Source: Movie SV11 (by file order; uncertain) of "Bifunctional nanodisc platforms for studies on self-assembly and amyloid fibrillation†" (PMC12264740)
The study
The authors ask how lipid nanodiscs (DMPC:DMPG 4:1), held by either a polymer belt (PMA) or a peptide belt (4F), affect the assembly of human amylin (hIAPP), a 37-residue peptide. The system is cell-free.

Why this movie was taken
It is one of a set of high-speed atomic force microscopy recordings on mica. The set covers nanodiscs alone, nanodiscs given fresh hIAPP monomer, and preformed hIAPP fibrils incubated with or without nanodiscs and then given 5 µM monomer. If the file order holds, this is the PMA-nanodisc and preformed-fibril sample with added monomer; the small field of view would also suit a nanodisc recording, with or without hIAPP. There is no fluorescent marker; in AFM images of this kind brighter normally means higher. Single panel; printed clock 0 to 1797 s; scale bar 50 nm.

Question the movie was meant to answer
What objects are on the surface, and do their number, size, shape or arrangement change over time?

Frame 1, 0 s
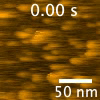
Particles about 10 to 20 nm across, the size expected of lipid nanodiscs, lie scattered on the mica, with a few larger patches near 30 nm that may be touching neighbours or small aggregates. A nanodisc is a small DMPC:DMPG bilayer whose greasy rim is shielded by a polymer or peptide belt. Its anionic DMPG gives it a negative face that should attract hIAPP, a positively charged peptide.

In other work, anionic membranes bind hIAPP monomers, concentrate them and promote helical intermediates. Depending on the lipid-to-peptide ratio, this speeds conversion to β-sheet fibrils or holds the peptide in small, off-pathway assemblies. Existing fibrils normally grow as monomers add to their ends. The experiment asks whether nanodiscs permit, redirect or block that assembly.

At the start, the surface carries separate, low, irregular particles and no continuous filament, although a fibril could lie outside this roughly 150 nm field. Height alone cannot separate empty discs from peptide-loaded discs or hIAPP oligomers, and which sample this is remains unsure. Many particles are smeared along the scan lines, so their elongation is not evidence of fibrils; some may be loosely held and shifting under the tip. Elongation, clustering or loss of particles would each point to a different outcome.

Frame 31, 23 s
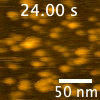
Most particles stay anchored to the mica over these 24 s and do not assemble into anything longer. The whole pattern shifts together by about 15 to 20 nm while neighbours keep their spacing, so this is drift of the stage, not diffusion. As the smearing eases, most particles prove compact and rounded, 10 to 17 nm across, as expected of single nanodiscs. That weakens the earlier reading of them as irregular and loosely held.

The two 30 nm patches persist without clear growth or break-up. One carries a taller spot that appears within 3 s, fades by 12 s and returns, so it is not steady growth. It may be a disc or peptide aggregate resting on, or rocking within, the cluster, or simply uneven tip contact.

A few bright particles in the upper field do change place between scans, most recently one beside a settled particle; these are probably weakly adsorbed discs or aggregates. No fibril is visible here, but 24 s is too short to show that nanodiscs block assembly.

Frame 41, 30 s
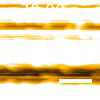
The nanodiscs cannot be followed through most of this scan, so it shows neither growth nor loss. Whole scan lines saturate across the field between 24 s and now, switching abruptly back to a normal height range in between. Discs adsorbing or hIAPP assembling would raise particles one by one, so this is a disturbance of the tip's height reading, and the horizontal bands are not fibrils.

Pipetting liquid into the cell is a likely cause. Companion recordings of this set show the same brief saturation once, within their first minute or so, and in two of them low material then covers the mica. That fits a planned addition, perhaps of the 5 µM monomer, better than a chance fault, but no label here confirms it.

In the lowest strip that returns to the normal range, low bumps reappear close to where particles sat before, on dark mica. Some discs there probably stayed bound, although the match is only approximate. If peptide has just arrived, any response should appear in the clean scans that follow, as taller, joined or missing discs, or as new material between them.

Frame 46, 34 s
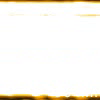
The nanodiscs and any peptide among them remain hidden, so this interval shows no assembly, loss or rearrangement. The height reading is now saturated across almost the whole field, more completely than at 30 s, and returns to the normal range only in thin strips at the two edges.

A lipid or peptide film spreading over the mica would be an alternative, but it is unlikely: the signal jumps along whole scan lines and still falls back to a dark, mica-like level at the edges. Those strips are too narrow to identify individual discs.

The disturbance has now lasted several seconds over successive scans, so it is more than one brief knock. A companion recording stays saturated for a similar 8 s or so, which favours liquid movement after an addition, although a shift in cantilever bending or material held on the tip could also sustain it. If monomer was added, it could already be binding the anionic discs unseen, so the next clean scan may not capture the earliest response.

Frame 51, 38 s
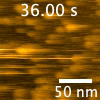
The nanodiscs came through the disturbance still bound to the mica in the same arrangement. The height signal recovers abruptly by 36 s on the printed clock, far too fast for a real layer to have formed and dissolved, which supports the earlier reading of a tip or liquid disturbance.

Despite smearing, the pattern of particles fits the one at 24 s after a shared shift of about 12 nm, and it fits clearly better there than at any other offset. Most particles are low and roughly 12 to 18 nm across, with some touching. The two that stand taller are not new: the left one matches the tall spot in the larger patch at 24 s, and the upper-right one lies close to a bright particle seen then. They could be stacked discs, aggregates or discs carrying peptide, but height alone cannot decide.

Bright single-line streaks beside the taller one at the left suggest loose material caught or pushed by the tip; they are not filaments, and the tails on many particles reflect poor tip tracking. Exchange of a few low discs could be missed in so smeared a scan. If monomer was added, no assembly response is resolved yet.

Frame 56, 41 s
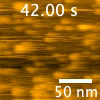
Most of the nanodisc-sized particles stay bound to the mica over these 6 s on the printed clock. The same low particles, the taller one at the left and the broad cluster below reappear with nearly the same spacing, shifted by only a few nanometres of shared drift. None joins into a filament.

One tall particle in the upper right does behave differently. It holds its place until 39 s, but by 42 s a similarly tall particle lies about 20 nm farther right, leaving a lower particle near the old site while neighbours barely move. This fits a weakly held disc or aggregate, perhaps one resting on another disc, hopping or being pushed by the tip. Loss of one object and arrival of another would look the same.

The streaks beside the left particle fade by 39 s while the particle stays, so any loose material there was separate from it. The general brightening at 42 s is probably a height-baseline shift, since taller and lower areas rise together, rather than peptide binding everywhere. No response to hIAPP is resolved.

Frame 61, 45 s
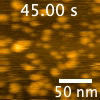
The nanodisc-sized particles hold their arrangement, and improved tip tracking now shows them as separate, compact bodies mostly 10 to 15 nm across. The central touching pair, the neighbouring pair above it and the two bodies one above the other at centre right keep their spacing while the field drifts together by about 5 nm. The broad lower cluster resolves into several disc-sized lobes, which favours discs packed side by side over one growing aggregate, although peptide among them would not be visible. The lower background and clearer low particles support the earlier reading of a baseline shift.

The exception is again the tall body in the upper right: only low particles remain near its last site. It probably desorbed or was pushed away by the tip, consistent with a weakly held disc or aggregate. The left particle reads taller, but one scan cannot separate added material from changing tip contact. No filament or field-wide response to hIAPP appears.

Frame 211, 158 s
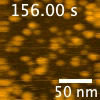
The anchored nanodiscs keep both their number and their arrangement for nearly two minutes, so hIAPP, if present, has not visibly joined, enlarged or removed them. The whole group is carried about 45 nm leftward and slightly down by steady drift. Within it, the upper trio, the stacked pair below, the small touching pair and the two larger bodies beneath keep nearly the same spacing, and even faint low particles survive. This points to firm attachment to mica rather than free diffusion. A shared area of about 10,000 nm² holds some 21 to 25 resolved bodies before the disturbance near 30 s and 21 to 27 after it.

The tall left body travels with its neighbours, its height rising and falling without a trend, until it crosses the edge by 120 s. It left the view by drift, and its taller reading at 45 s was probably not growth. The crowded patch at the upper right likewise drifted in rather than assembling there.

The mica between the discs also stays bare, whereas in a companion recording with a similar disturbance low material crowded the surface within about a minute; that sample's identity is unconfirmed. No filament appears. If monomer came with the disturbance, two minutes may be too short for fibrils to nucleate, and small amounts bound to discs would escape detection.

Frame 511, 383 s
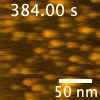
Most of the nanodiscs remain bound and separate through 384 s, now almost six minutes after the disturbance that might have been the monomer injection, with no filament or general enlargement. The group drifts on by about 70 nm leftward, and vertically it now moves up rather than down. The broad lower pair keeps its spacing until it reaches the left edge, while a stacked pair from the right stays about 8 nm apart. Much of the field is therefore new mica, so particle counts alone cannot show binding or loss.

The crowded patch looks larger at 195 s because more of it drifts into view, then leaves through the top. Disc-sized bodies along its margin suggest packed nanodiscs, though peptide could be among them.

One tall body is plainly loose. At the lower right edge until 207 s, it is gone from there at 210 s while a similarly tall body appears about 20 nm to the left; its neighbours barely move, so it probably hopped, although loss of one and arrival of another would look the same. It then stays with its neighbours, often streaked by the tip, until 285 s and is missing in the very next scan. A weakly held disc or aggregate pushed off by the tip is likely. The final smearing is poorer tip tracking, not elongation.

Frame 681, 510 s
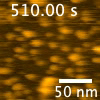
The nanodiscs still show no visible assembly response by 510 s, about eight minutes after the possible injection. Nearly every body followed from 384 s keeps its place among its neighbours while the group drifts about 30 nm leftward. Vertical drift first carries it up, then reverses, leaving little net change. Even closely spaced discs stay distinct, so mica attachment outweighs any tendency to diffuse together and fuse. The smearing clears by 426 s without lasting elongation.

The tall, two-lobed patch near the scale bar, roughly 25 to 30 nm long, did not form here. Its top was already visible above the bar at 384 s, and the drift then uncovered it. Its lobes keep a similar layout despite fluctuating height, and no filament extends from it. It is probably a cluster of packed or stacked discs, perhaps with peptide; a fibril fragment is possible, but no filament shape supports that. The tall body at the right edge likewise drifted in. Small amounts of disc-bound hIAPP would remain undetected.

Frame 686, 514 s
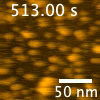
The nanodiscs neither assemble nor rearrange over these 3 s. Every body that can be followed, including the closely spaced ones, reappears at 513 s with the same neighbours, and the group has drifted only about 3 nm further left. Discs free to diffuse on the mica would have scattered relative to one another between scans, so their adhesion to it still dominates.

The two-lobed patch keeps its layout, with no filament growing from its ends. Its slightly different outline is within scan-to-scan variation, as are the small changes in shape and height of the single discs, so none of these is evidence of hIAPP binding. The tall body at the right edge looks larger because drift is bringing more of it into view. One scan interval is too short to test fibril growth, which would have to show as steady lengthening over many scans.

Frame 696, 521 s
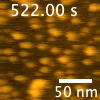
The nanodiscs stay fixed to the mica through a second disturbance, milder than the one near 30 s, and still show no assembly. Between 513 and 516 s the whole group jumps about 13 nm leftward and slightly down, then barely moves, far more abruptly than the slow drift before it. The closely spaced central discs and the two-lobed patch keep their arrangement, so the sample shifted under the tip rather than the discs diffusing.

The height baseline also rises, breaks sharply partway through the 519 s scan and recovers by 522 s. That is too fast for peptide or lipid to coat and leave the surface. A knock or liquid movement is likely; a pipetting step is possible, so the monomer need not have been added near 30 s.

Carried fully into view, the tall body at the right is compact, about 15 nm across, which fits a stacked or peptide-loaded disc, or a small aggregate. No filament appears.

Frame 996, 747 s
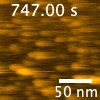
The nanodiscs still behave as separate bodies pinned to the mica, with no visible hIAPP-driven assembly about four minutes after the second disturbance. Drift speeds up and carries the group about 140 nm leftward, most of it before 710 s, wandering up and down, so the current field is almost entirely new mica. Particle counts therefore cannot show binding or loss, but neighbours followed from scan to scan keep their spacing.

The tall body at the right crosses the field to the left edge by 708 s, staying compact without steady growth or filament. Unlike the earlier tall bodies that vanished, it is firmly held, fitting a stacked disc or small aggregate.

The long, two-lobed structure now at lower left is not a new fibril or the earlier two-lobed patch, which left with the drift. It is a second cluster, already near the bottom at 708 s and carried upward with its neighbours; it is probably packed discs, perhaps with peptide. A bright band across the field at 720 s covers only about nine successive scan lines and is gone at 723 s with the discs unchanged, so it is a momentary height jump rather than a fibril or deposit. The widespread stretching at 747 s is poorer tip tracking.

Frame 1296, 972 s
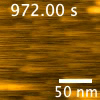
The nanodiscs stay separate and bound to the mica until at least 933 s, about 15 minutes after the first disturbance and 7 after the second, with no visible hIAPP-driven assembly. Drift nearly stalls until 858 s, so here the same patch of surface can be watched. As tip tracking improves by 822 s, the stretched bodies of 747 s resolve into compact, mostly 10 to 15 nm discs that keep their neighbours, confirming that the stretching was not fibril formation.

The two-lobed cluster is the best local test for growth. It stays about 30 nm long and keeps the same tilt from 822 to 933 s while drift resumes leftward and down, so neither end is extending detectably. That favours packed discs or a stable aggregate over a growing fibril seed, though a fragment that cannot elongate remains possible.

At 972 s its long streak lies where drift would place the cluster. Smearing hides most discs, so their loss or a peptide coating cannot be judged from this scan.

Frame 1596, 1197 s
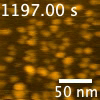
The nanodiscs survive the poor scan at 972 s: by 1008 s compact 10 to 15 nm bodies return, so that smearing was tip tracking rather than loss or a peptide coating. A recognisable ring of discs keeps its layout through 1197 s while the field moves about 50 nm left and 30 nm up. Nearly half of that comes at once: between 1071 and 1074 s everything jumps about 24 nm together, and ring and neighbours reappear unchanged. The sample slipped under the tip, and the discs stayed attached through the jolt.

The row of three tall bodies at lower centre is not a growing fibril. The field's movement brings in the first two side by side and the third emerges from behind the scale bar, with distinct bodies throughout.

Something local does change around them between 1131 and 1134 s. Within one scan the middle body loses much of its height, and the compact body above the row also becomes lower and broader, and later streaky. Probably stacked or weakly held discs slid or came apart, perhaps under the tip; peptide-driven remodelling is possible but less likely, since most neighbours stay unchanged. No filament has appeared about 19 minutes after the first disturbance.

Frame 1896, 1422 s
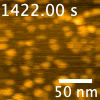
The nanodiscs remain separate and bound to the mica, while drift carries them about 85 nm leftward, fastest between 1233 and 1272 s. Groups that stay in view keep their spacing, so nothing points to hIAPP-driven assembly among them. The tallest body of the earlier row comes loose in stages: from about 1254 s its top flickers from one scan line to the next, and by 1269 s only low material is left in its place while its neighbours stay. The tip probably worked off an upper layer, such as a stacked disc or a weakly held aggregate. The row's rightmost body stays compact until it leaves.

The tall, beaded arc at upper right is new to view but did not form here: its parts arrive with the drifting field from 1272 s on and keep their layout from 1383 s. At least 65 nm long, it is the best fibril candidate so far. Its knots and bends fit a chain of clustered discs or aggregates better, although a fibril decorated with discs remains possible. The low, lobed patch beneath it drifted in too, probably as packed discs.

The general rise in height at 1422 s is a baseline shift, not peptide coating.

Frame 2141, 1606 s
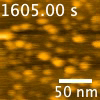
The nanodiscs stay separate and firmly bound, and the best fibril candidate now looks more like a row of discs. Drift carries everything about 110 nm leftward and 25 nm down, slowly until 1452 s and then steadily, so much of the present field is again new mica.

As the beaded arc moves into full view, its right arm proves to end in two disc-sized bodies. It gains no beads between 1512 and 1605 s, when a gap separates that arm from the tall knot. A fibril should form a continuous ridge, so a chain of neighbouring discs or small aggregates is more likely, though a decorated fragment is not excluded. The low patch beneath partly resolves into disc-sized lobes by 1575 s, supporting packed discs.

The line of tall, compact bodies drifted in and keeps its arrangement without joining; these could be stacked or peptide-loaded discs. The lower baseline at 1452 s confirms that no coating formed at 1422 s. About 26 minutes after the first disturbance, no filament growth is visible.

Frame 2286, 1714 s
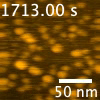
The nanodiscs remain single, firmly bound bodies, with no filament about 28 minutes after the first disturbance and 20 after the second. Drift is slower, about 35 nm leftward and 14 nm down, so much of the same surface stays in view. The three tall, compact bodies in the diagonal line keep their spacing to within a few nanometres, and the two-lobed pair above neither lengthens nor merges with the disc just beyond its end. Even nearly touching discs therefore show no sign of fusing or being bridged by peptide.

The line's third body looks lower around 1659 s but recovers by 1695 s, so this was probably changing tip contact rather than loss. The beaded arc leaves through the left edge without its visible arm gaining beads, which further weakens the fibril reading without excluding an inert fragment. At 1710 and 1713 s a low arm extends from the tall body at right, where a low body had touched its upper side at 1707 s. A small disc shifting around it would explain both; two scans cannot establish growth.

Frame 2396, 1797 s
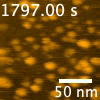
The nanodiscs finish the recording as separate, mica-bound bodies, with no filament about 29 minutes after the first disturbance. Drift carries them another 40 nm leftward and 19 nm down, yet the two tall bodies near the centre keep their roughly 31 nm spacing, and the small group above them keeps its layout.

The low arm at 1713 s was not growth: it is gone in the next scan, at 1716 s, and the body returns to a compact shape. Another low body appears beside it at 1770 s and vanishes by 1782 s, perhaps a loosely held disc shifting under the tip. The widened gap in the diagonal line arises as its left members stretch near the scan edge, so it probably reflects scan distortion. The lobed cluster at lower right drifted in, probably as packed discs.

The film shows stable discs without visible assembly. It cannot show inhibition, because monomer delivery, bound peptide and fibrils outside the field remain unknown.

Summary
The nanodiscs, small DMPC:DMPG bilayers held by a belt, behaved as separate particles bound to the mica for about 30 minutes. In other work, anionic lipids can greatly speed hIAPP aggregation (PMC11728924), yet DMPC:DMPG discs with a protein belt delayed it under most conditions, less so as DMPG rose (PMC5706959). Neither outcome can be read here, since no filament grew. Most particles were compact, 10 to 17 nm across, and kept their spacing while stage drift carried the field over new mica.

The height signal was disturbed at about 24 to 36 s and again at 513 to 522 s. The first resembles a saturation seen once in companion recordings and is probably a liquid addition; the same discs were in place afterwards. The field also jumped about 24 nm between 1071 and 1074 s without rearranging. A few tall bodies moved or vanished (42 to 45 s, 207 to 210 s, 285 to 288 s, 1266 to 1269 s), and one small group changed between 1131 and 1134 s, probably through weakly held or stacked discs shifting under the tip. The best fibril candidate, a beaded arc (1383 to 1605 s), gained no beads and looked more like a row of discs. At 1797 s the discs were still separate.

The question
The movie answers the question largely for the surface, but not for the peptide. The surface carries nanodisc-sized particles, some taller bodies and small lobed clusters; 510, 1197 and 1797 s show them best. Their size, shape and arrangement show no lasting general change, apart from rare local losses and shifts. Stretched particles at 0, 747 and 972 s reflect poor tip tracking.

Where the same area could be compared across the first disturbance, the number of resolved bodies hardly changed. Later, drift replaces the area, but successive fields hold about 3 resolved bodies per 1000 nm², covering roughly 30 to 37%, with no sustained trend. Slow exchange could still be missed. In two companion recordings low material covered the mica within about one to one and a half minutes of a similar disturbance; here it stayed bare between discs. No fibril growth is seen, but this does not show that nanodiscs block hIAPP: the sample and monomer addition are unconfirmed, bound peptide is invisible, and preformed fibrils may lie outside the 150 nm field.

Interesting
1. Discs hardly diffuse, although DMPG and mica are both negative. If the belt is PMA it may supply the attraction: a nanodisc-forming polymethacrylate used elsewhere is cationic (PMC10875731). Cations could also bridge the surfaces. The immobility is clear; the cause is a guess. Varying salt, adding EDTA or comparing PMA with 4F would test it. Such pinning could also hide a face from peptide, so solution assays should be compared.

2. Tall bodies seem to be of two kinds: some stay firmly bound while others hop, flicker or disappear within one or a few scans. Stacked discs, peptide-loaded discs or aggregates could explain this. I am moderately sure of the difference in stability, not of composition. Calibrated height distributions with and without hIAPP, lower tip force and labelled peptide would help.

3. Closely packed discs remain distinct for minutes, such as the two-lobed cluster at 822 to 933 s. The belt may prevent fusion, or adhesion may simply hold discs apart. I am fairly sure that no fusion is visible, but lipid exchange would be undetectable, and in other polymer-belted discs it takes only seconds in solution (PMC5381093). Fluorescence-based lipid-mixing assays, with and without hIAPP, would test both.

